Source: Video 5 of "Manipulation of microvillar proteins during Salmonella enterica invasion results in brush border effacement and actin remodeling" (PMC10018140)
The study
The authors infect polarized epithelial cell layers with Salmonella enterica serovar Typhimurium and use live imaging, bacterial mutants and inhibitors to study the host actin cytoskeleton during bacterial entry.

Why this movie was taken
To follow three host actin-associated proteins in living MDCK cells during infection, apparently with wild-type bacteria (strain not stated in the caption). Three separate recordings are side by side: IQGAP1 (eGFP-tagged, left), cofilin (middle) and cortactin (right), the latter two with red tags (RFP or mCherry; the paper is inconsistent). Spinning-disc maximum projections; protein signal is in 'fire' pseudo-colour (dark blue low, through red and yellow, to white high), with a different intensity range under each panel. Grey-white rods are presumably fluorescent Salmonella, though the caption does not say so. Imaging is described as continuous for 30 min, but the clocks (h:min:s.ms) start at 0 and end near 18:49, 19:32 and 16:32 min:s, left to right. Scale bars 4 µm.

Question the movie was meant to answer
Does the distribution or intensity of each protein change in cells exposed to Salmonella, and if so, where and when?

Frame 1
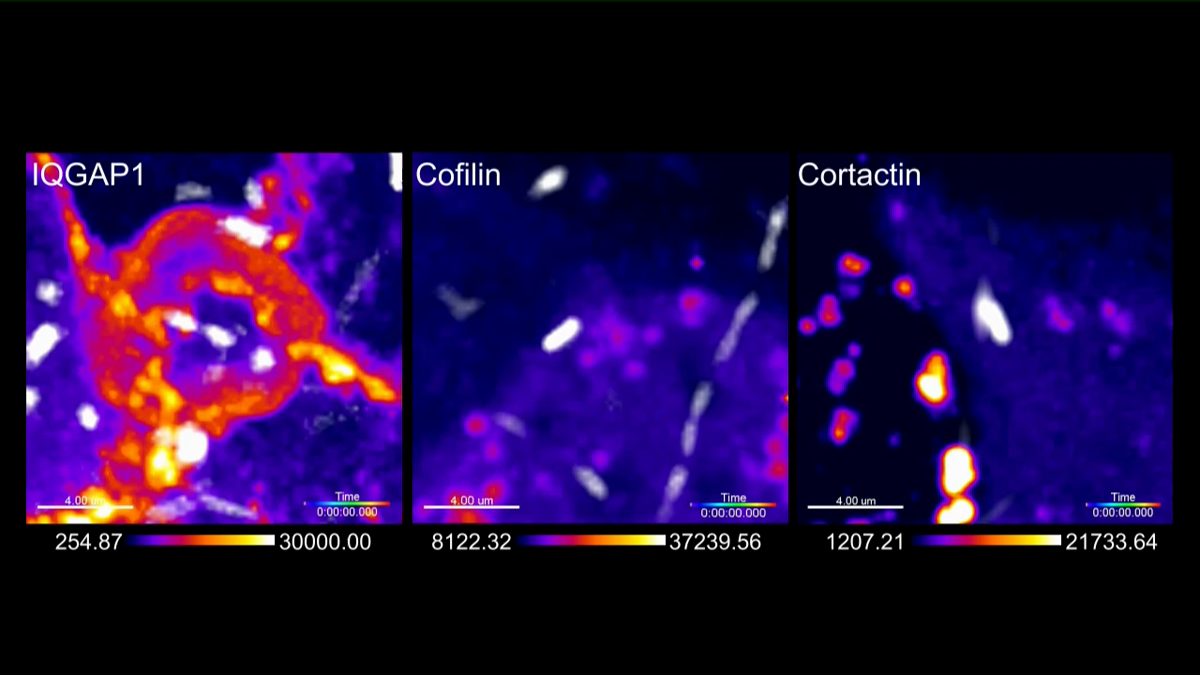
Salmonella enters epithelial cells by making them engulf it. From other work, its SPI-1 type III secretion system injects effectors such as SopE, SopE2, SopB and SipA, which activate Rho GTPases and drive Arp2/3-dependent actin assembly into membrane ruffles. The three tagged host proteins report different parts of this machinery: IQGAP1 is a scaffold linking Rac1/Cdc42 to actin and to cell junctions, and is known to gather at Salmonella entry sites [PMC5552672]; cofilin severs and recycles filaments; cortactin binds Arp2/3 and stabilises branches. The movie asks whether each gathers where bacteria engage the cell.

The recordings do not start in the same state. IQGAP1 is already concentrated in a broad ring about 9 µm across with rods within and around it, so a ruffle is probably already under way; the bands running outward from it look like cell–cell contacts, where IQGAP1 normally resides. Cofilin is mostly diffuse with scattered puncta, and no rod has a clear halo. The dim, evenly spaced rods in a line may be one swimming bacterium caught in successive optical slices. Cortactin is low and diffuse in one cell, with no enrichment at the bright rod over it; the intense spots in and beside the dark neighbouring area are not associated with visible bacteria, and are perhaps vesicles or aggregates. These two panels thus offer a near-baseline.

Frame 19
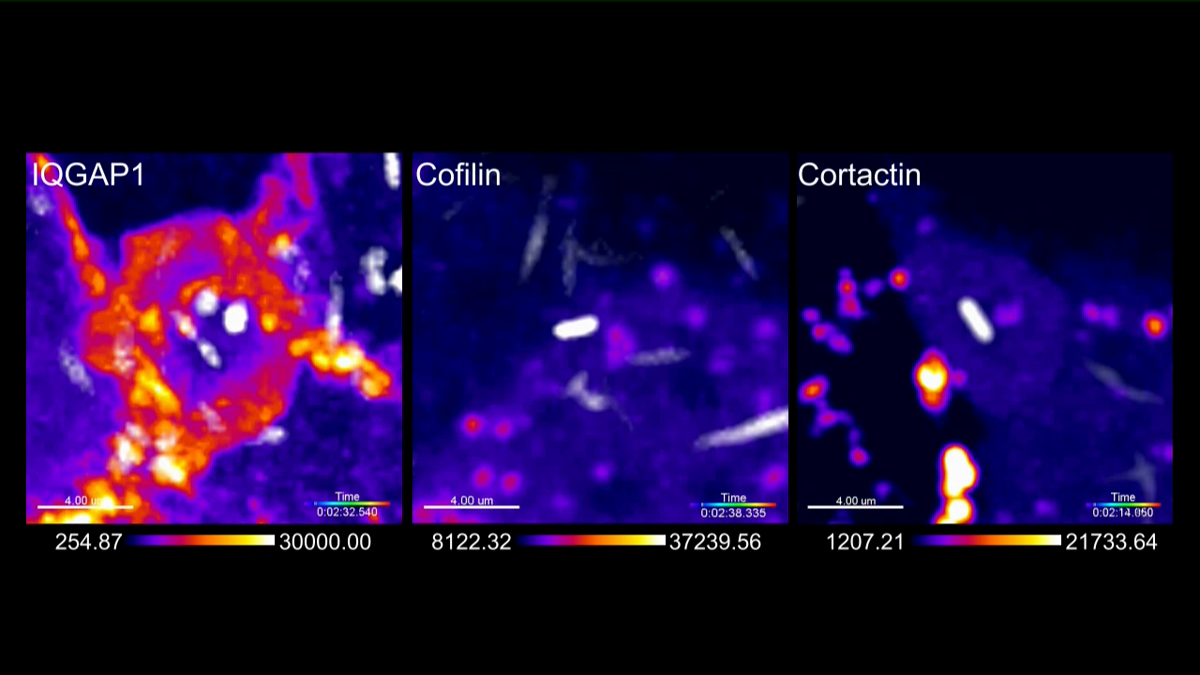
The cortactin cell is now raising a ruffle around its docked bacterium. Nothing surrounds the rod at 0:26, but by 0:53 cortactin is faintly raised in a disc about 5 µm across, and this widens to about 7 µm by 2:14, its edge advancing roughly 0.7 µm per minute. By 1:47 its margin is brighter than its centre, about 1.6 times the adjacent cytoplasm once empty background is subtracted. This fits effector-driven Arp2/3 branching that pushes membrane outward, with cortactin joining the advancing edge. The gain is still small, so cytoplasm displaced into a thickened margin could contribute. The bright spots in the dark neighbour shift and regroup without following bacteria, which favours mobile vesicles.

In the cofilin cell, one rod stays in place and only pivots while others come and go, so it is probably attached. Cofilin has not gathered around it; the scattered puncta just wander.

The IQGAP1 ring persists but is remodelling: one side has drawn inward, and its low-signal centre has narrowed and partly filled around several rods. The ruffle may be closing over them, although a projection cannot show whether they are internalised.

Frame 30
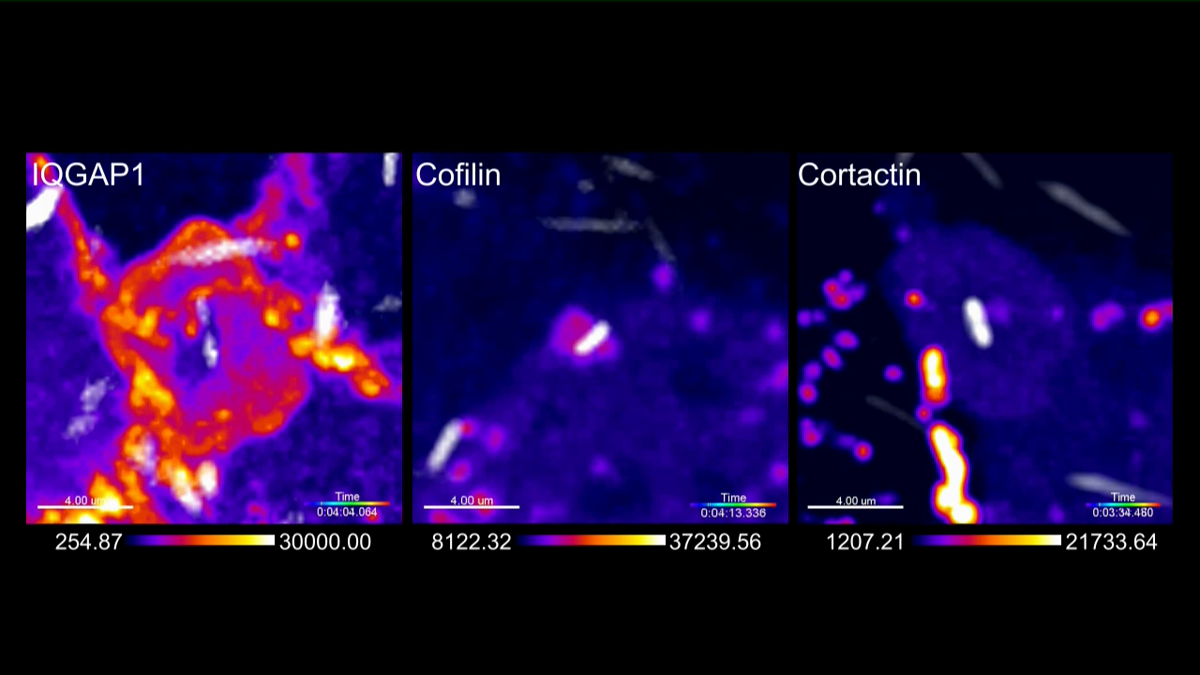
Cofilin is now gathering at the attached bacterium. At 3:10 and 3:41 a modest punctum sits against one side of the rod, but by 4:13 a brighter patch about 2 µm across lies against the opposite flank, with weaker signal where the punctum had been, so a drifting punctum is unlikely to explain it. Because cofilin severs aged filaments and replenishes the monomer pool, this probably marks actin beginning to turn over at the entry site. In other work, however, the effector SipA shields filaments from cofilin [PMC5552672], so its presence does not prove severing.

The cortactin disc widens from about 7 to 8 µm and spreads over its dark neighbour, while its edge slows and its peak signal does not rise. Its margin stays brighter than its centre, which suits cortactin following the ruffle's edge, although a thicker, folded margin would look similar.

The IQGAP1 ring thins into narrower, folded strands while its low-signal interior keeps narrowing, so the closure I suggested may be continuing. Two rods remain inside, but the two brightest were gone by 3:03 and had probably not been trapped.

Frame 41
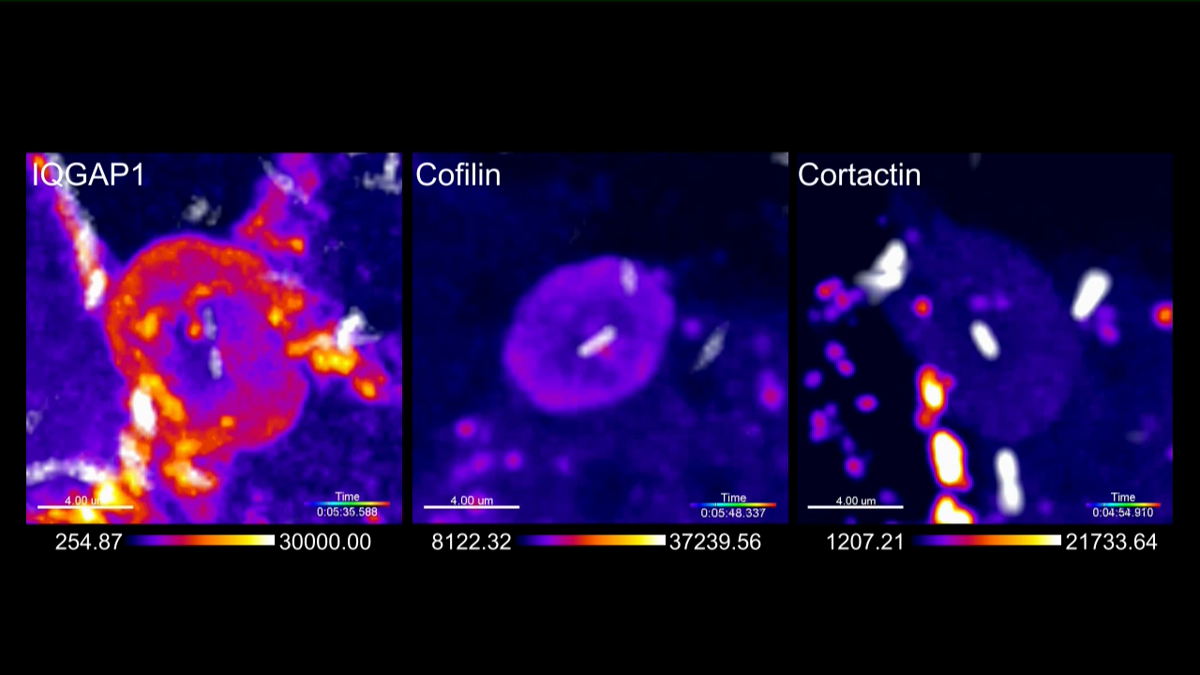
The cell now mounts a full ruffle around the attached bacterium, and cofilin travels with it. The patch becomes a solid disc about 3.7 µm wide by 4:45, opens into a ring of about 5.4 µm by 5:16 and reaches roughly 6.6 µm by 5:48, so its edge advances near 1.5 µm per minute. The disc first rises to one side of the rod, which lies at its border at 4:45; the ruffle then spreads past it, so that the rod is near the centre only by 5:48. Meanwhile the interior falls back and only a small spot persists beside the rod. Actin assembly is probably moving outward from the injection site, with cofilin recycling filaments in the advancing rim. The rim dims as it widens, and without a volume marker, thicker cytoplasm in a raised fold could contribute.

A second rod lies at the rim at 5:48. In other work ruffles trap passing Salmonella, but one frame cannot show capture.

The IQGAP1 ring rounds out at about 8–9 µm, with two rods still inside, while its free rim begins to dim. The cortactin disc reaches about 8.5 µm and keeps a brighter margin, but its peak does not rise.

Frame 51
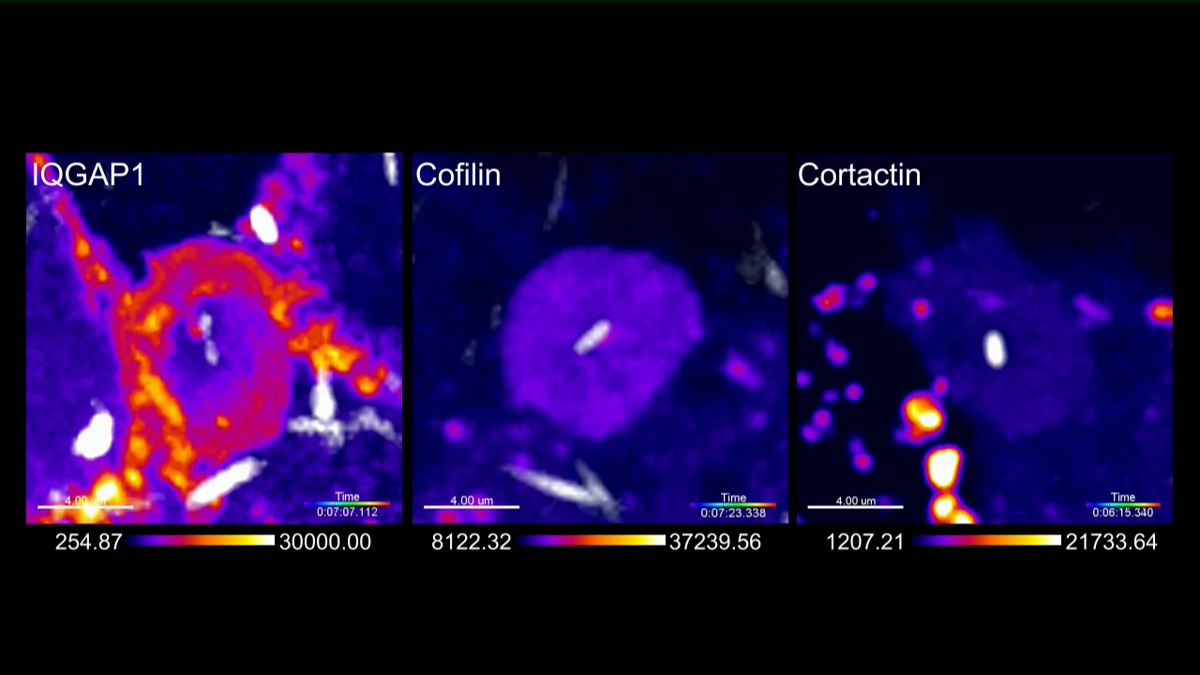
The cofilin-bearing ruffle is passing from rapid spreading to a slower, filled-in stage. Its diameter grows from about 6.6 to nearly 8 µm by 7:23, so the edge now averages only about 0.4 µm per minute, and most of that gain comes before 6:51. The distinct rim gives way to a nearly even disc, and the spot beside the rod, still bright at 6:20, fades by 6:51. The outward burst is probably weakening while cofilin, and the actin turnover it supports, spreads through the whole protrusion; a ruffle folding inward and flattened by the projection could look similar. The central rod remains, but the second rod seen at the rim is not retained, so that contact was not capture.

The IQGAP1 ruffle draws in slightly, and its flank condenses into a beaded band continuous with the neighbouring junctional signal. Its low-signal interior widens again, so the ruffle is not sealing over the two inner rods, which stay put; their internalisation remains unproven.

The cortactin disc has stopped widening at about 8 µm and becomes more lobed, without a clear rise in signal. Its docked rod pivots and looks shorter, perhaps because it is tilting.

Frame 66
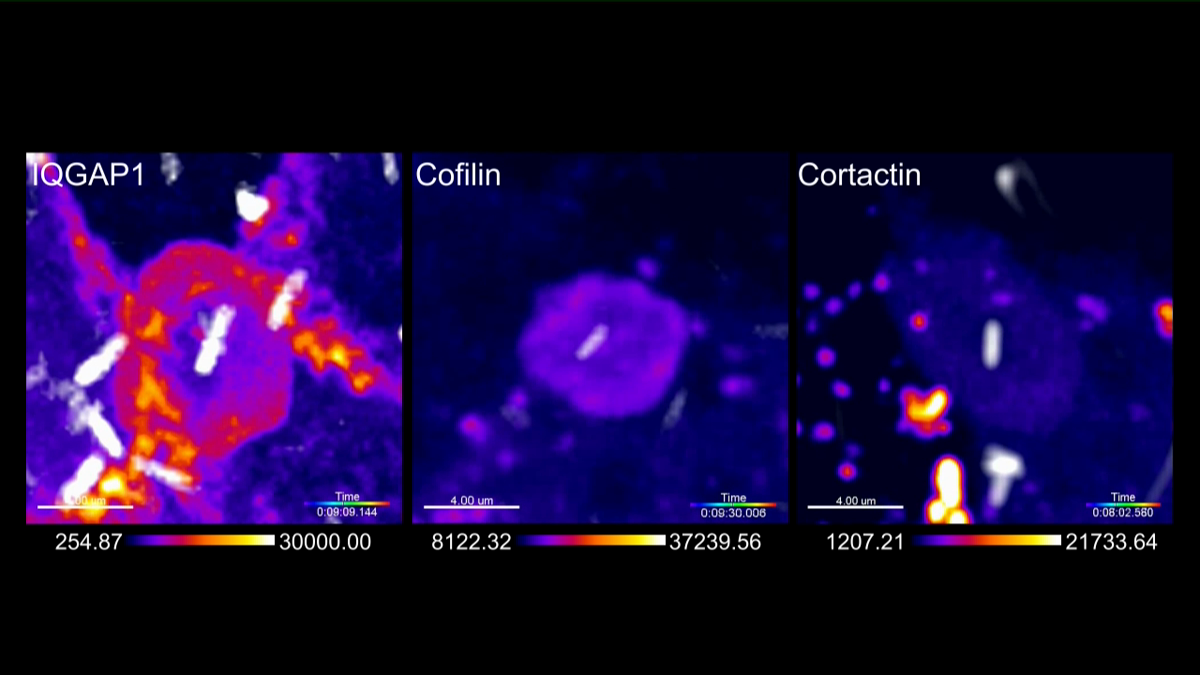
The cofilin-bearing ruffle has stopped spreading and is now retracting. Its outline turns irregular by 8:26, then shrinks from about 8 µm to roughly 7 by 6 µm by 9:30, while the attached rod stays central. Filament disassembly has probably overtaken assembly at the edge, which would suit cofilin's severing role, though folding inward could look the same. A brighter cofilin patch flares beside the rod at 8:58, and by 9:30 it is gone and the rim is slightly brighter. That loosely repeats the earlier patch-then-ring sequence, so the bacterium may still be driving local turnover, but one frame is weak evidence.

The IQGAP1 ruffle keeps nearly the same size as its low-signal interior partly fills. Its flanks and the neighbouring junctions are both dimmer than at the start, so loss of scaffold cannot be separated from bleaching here. A bright rod now lies over the inner ones, and could be passing above.

The cortactin disc keeps its width. Its margin holds steady while the adjacent cytoplasm dims, so it now stands at about twice that cytoplasm after background subtraction; this suggests retained cortactin, though a thicker fold is possible. Its docked rod looks long again, supporting tilting.

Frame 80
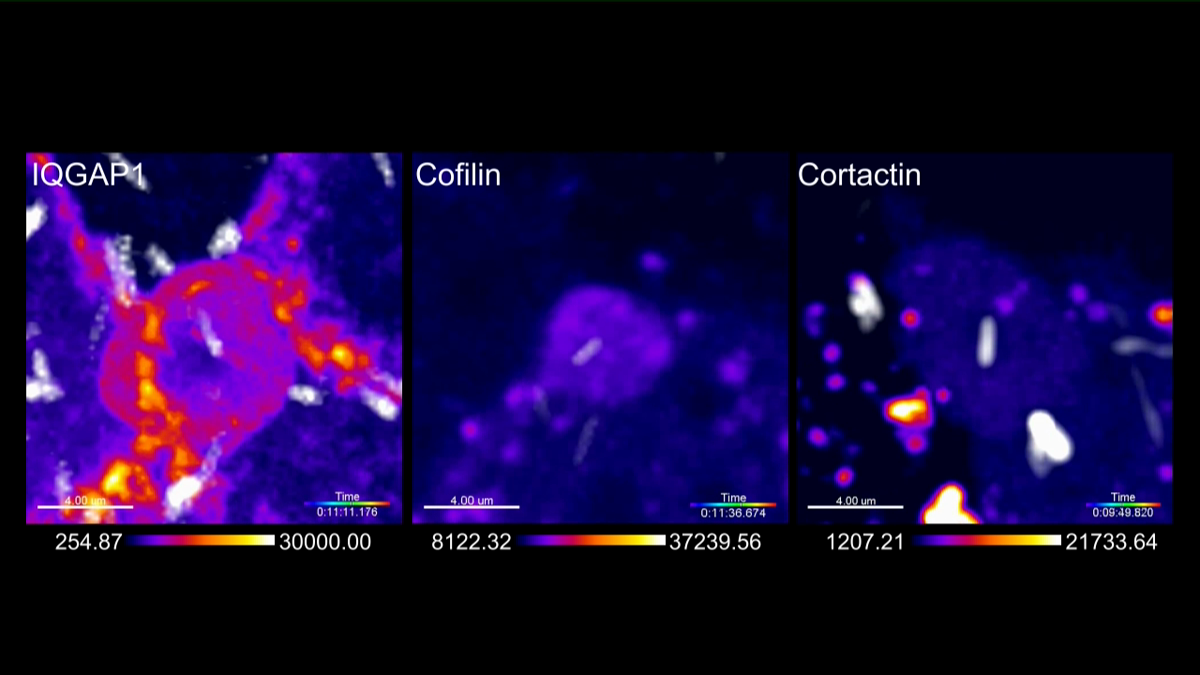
The cofilin-bearing ruffle keeps collapsing at a nearly constant pace. It shrinks from about 7 by 6 µm to about 6 µm by 10:01 and to roughly 5 µm by 11:36. A weak rim remains at 10:01, but cofilin is then nearly even across the disc. Its signal does not brighten as the area falls, so cofilin is probably returning to the cytoplasm as the actin protrusion is dismantled, rather than simply being compressed. The attached rod stays put but ends nearer one edge, so retraction is slightly lopsided. No second flare appears beside it, which weakens my suggestion of repeated local turnover. Whether the bacterium has been taken in cannot be told.

The IQGAP1 ruffle has begun to contract as well, from about 8.5 to 7.5 µm along its longer axis. Its free rim dims by about a quarter relative to the cytoplasm beyond, while the beaded band and the neighbouring junction change little. That difference argues against bleaching alone, so some scaffold is probably leaving the rim. The bright rod over the interior is gone and only dim rod signal remains, which supports a passing bacterium.

The cortactin disc holds its width around its docked rod but dims slightly, and its margin is less distinct.

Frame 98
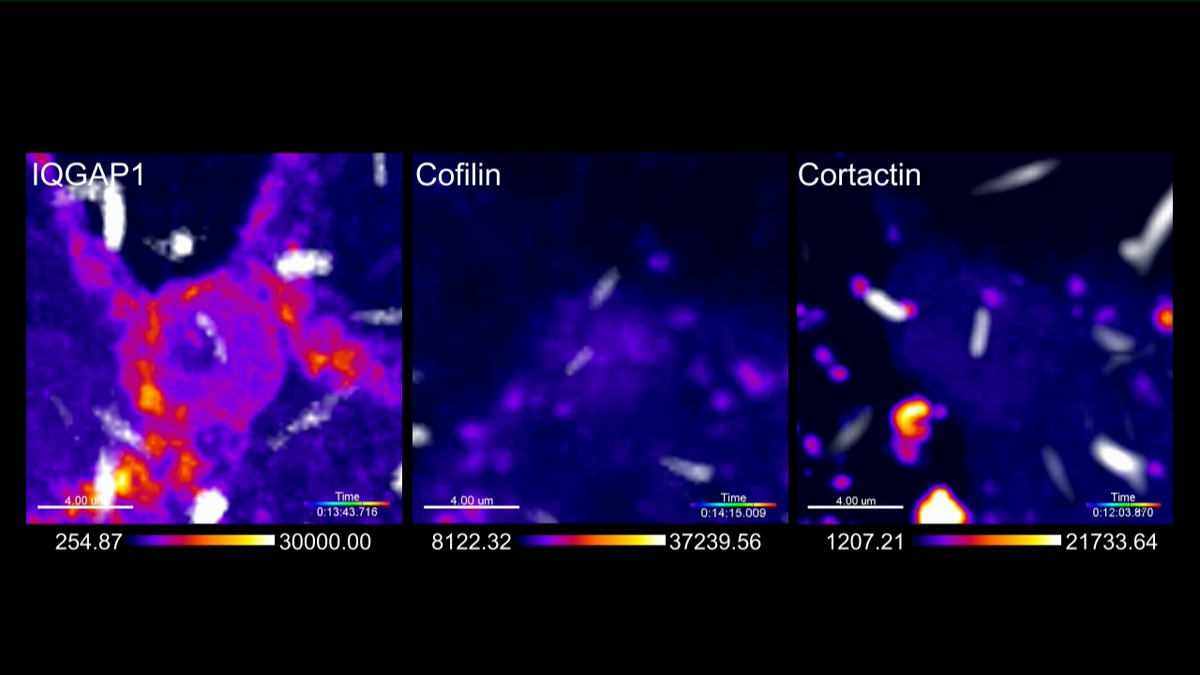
The cell has now dismantled most of the cofilin-bearing ruffle. From 11:36 to 12:40 the roughly 5 µm disc becomes ragged, then it loses its sharp edge and fades from 13:11 until only a faint haze remains at 14:15. Nearby cofilin puncta stay bright, so bleaching or focus loss is unlikely. Cofilin is probably dispersing into the cytoplasm as the last filaments disassemble. The attached rod keeps its place at one side of the haze, so the response has ended without the bacterium leaving. Its own signal has dimmed steadily while passing rods stay bright; repeated illumination of one stationary bacterium probably explains this, so it is not evidence of killing or uptake.

The IQGAP1 ruffle is also contracting, from about 7.5 to 6.5 µm. It loses most of the flank that bulged beyond the beaded band, and its low-signal interior narrows to a small hollow around the rod signal. The rim persists and now dims about as much as the junctions, so over this interval the scaffold seems mainly to withdraw with the membrane.

The cortactin disc fades a little and draws back slightly over its dark neighbour, its edge becoming blurred. Rods recur beside bright spots at the cell border, but those spots predate them and do not clearly brighten.

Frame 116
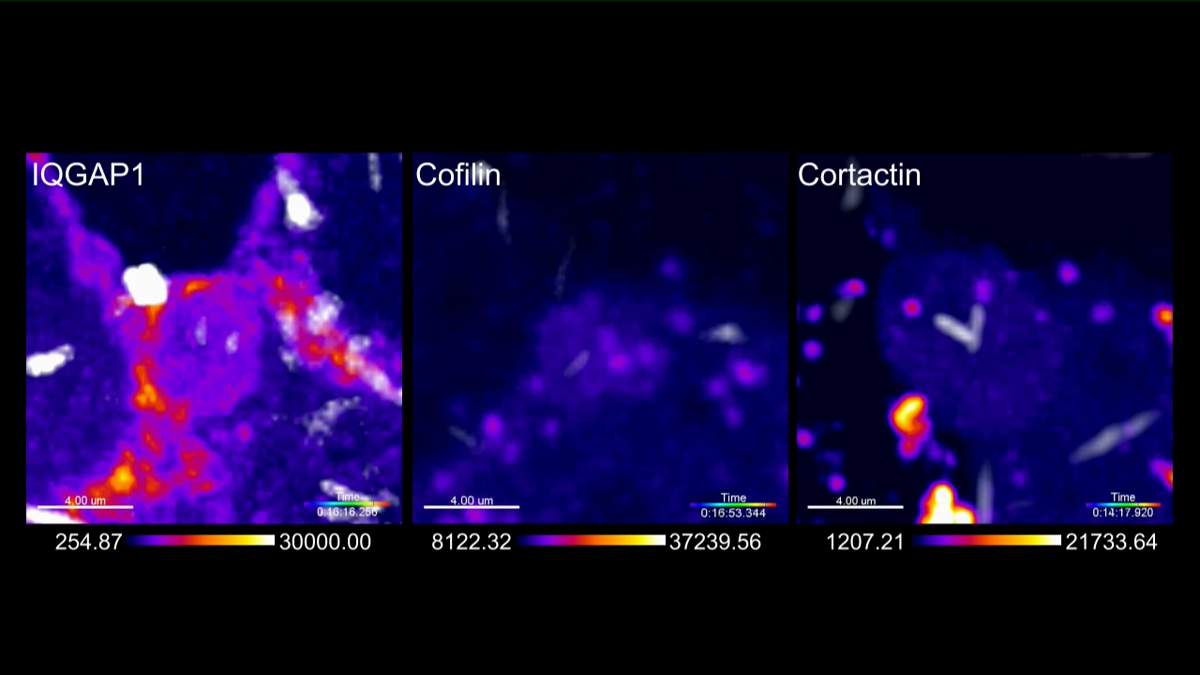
The IQGAP1 ruffle is now collapsing in earnest. It shrinks from about 6.5 to just over 5 µm, its free edge draws away from the neighbouring junction, and the hollow fills until IQGAP1 is nearly even across the disc. The free rim has lost its enrichment over the interior, so scaffold is dispersing as well as withdrawing with the membrane. The beaded band persists, fitting a junctional pool. Two separate rods stay inside, so retraction has not expelled them.

In the cortactin cell, a second rod leaves the border spots and creeps about 3 µm in two minutes until it touches the docked one. That is far too slow for free swimming, which exceeds 25 µm per second in other work [PMC3406100]. It may be carried by moving membrane or drawn into the ruffle, although hindered surface motility is possible. Cortactin does not brighten around the pair, but its disc becomes rounder and better outlined again.

The cofilin haze has stopped fading, with the rod still at its flank; the puncta within it may be wanderers, so renewed recruitment is unproven.

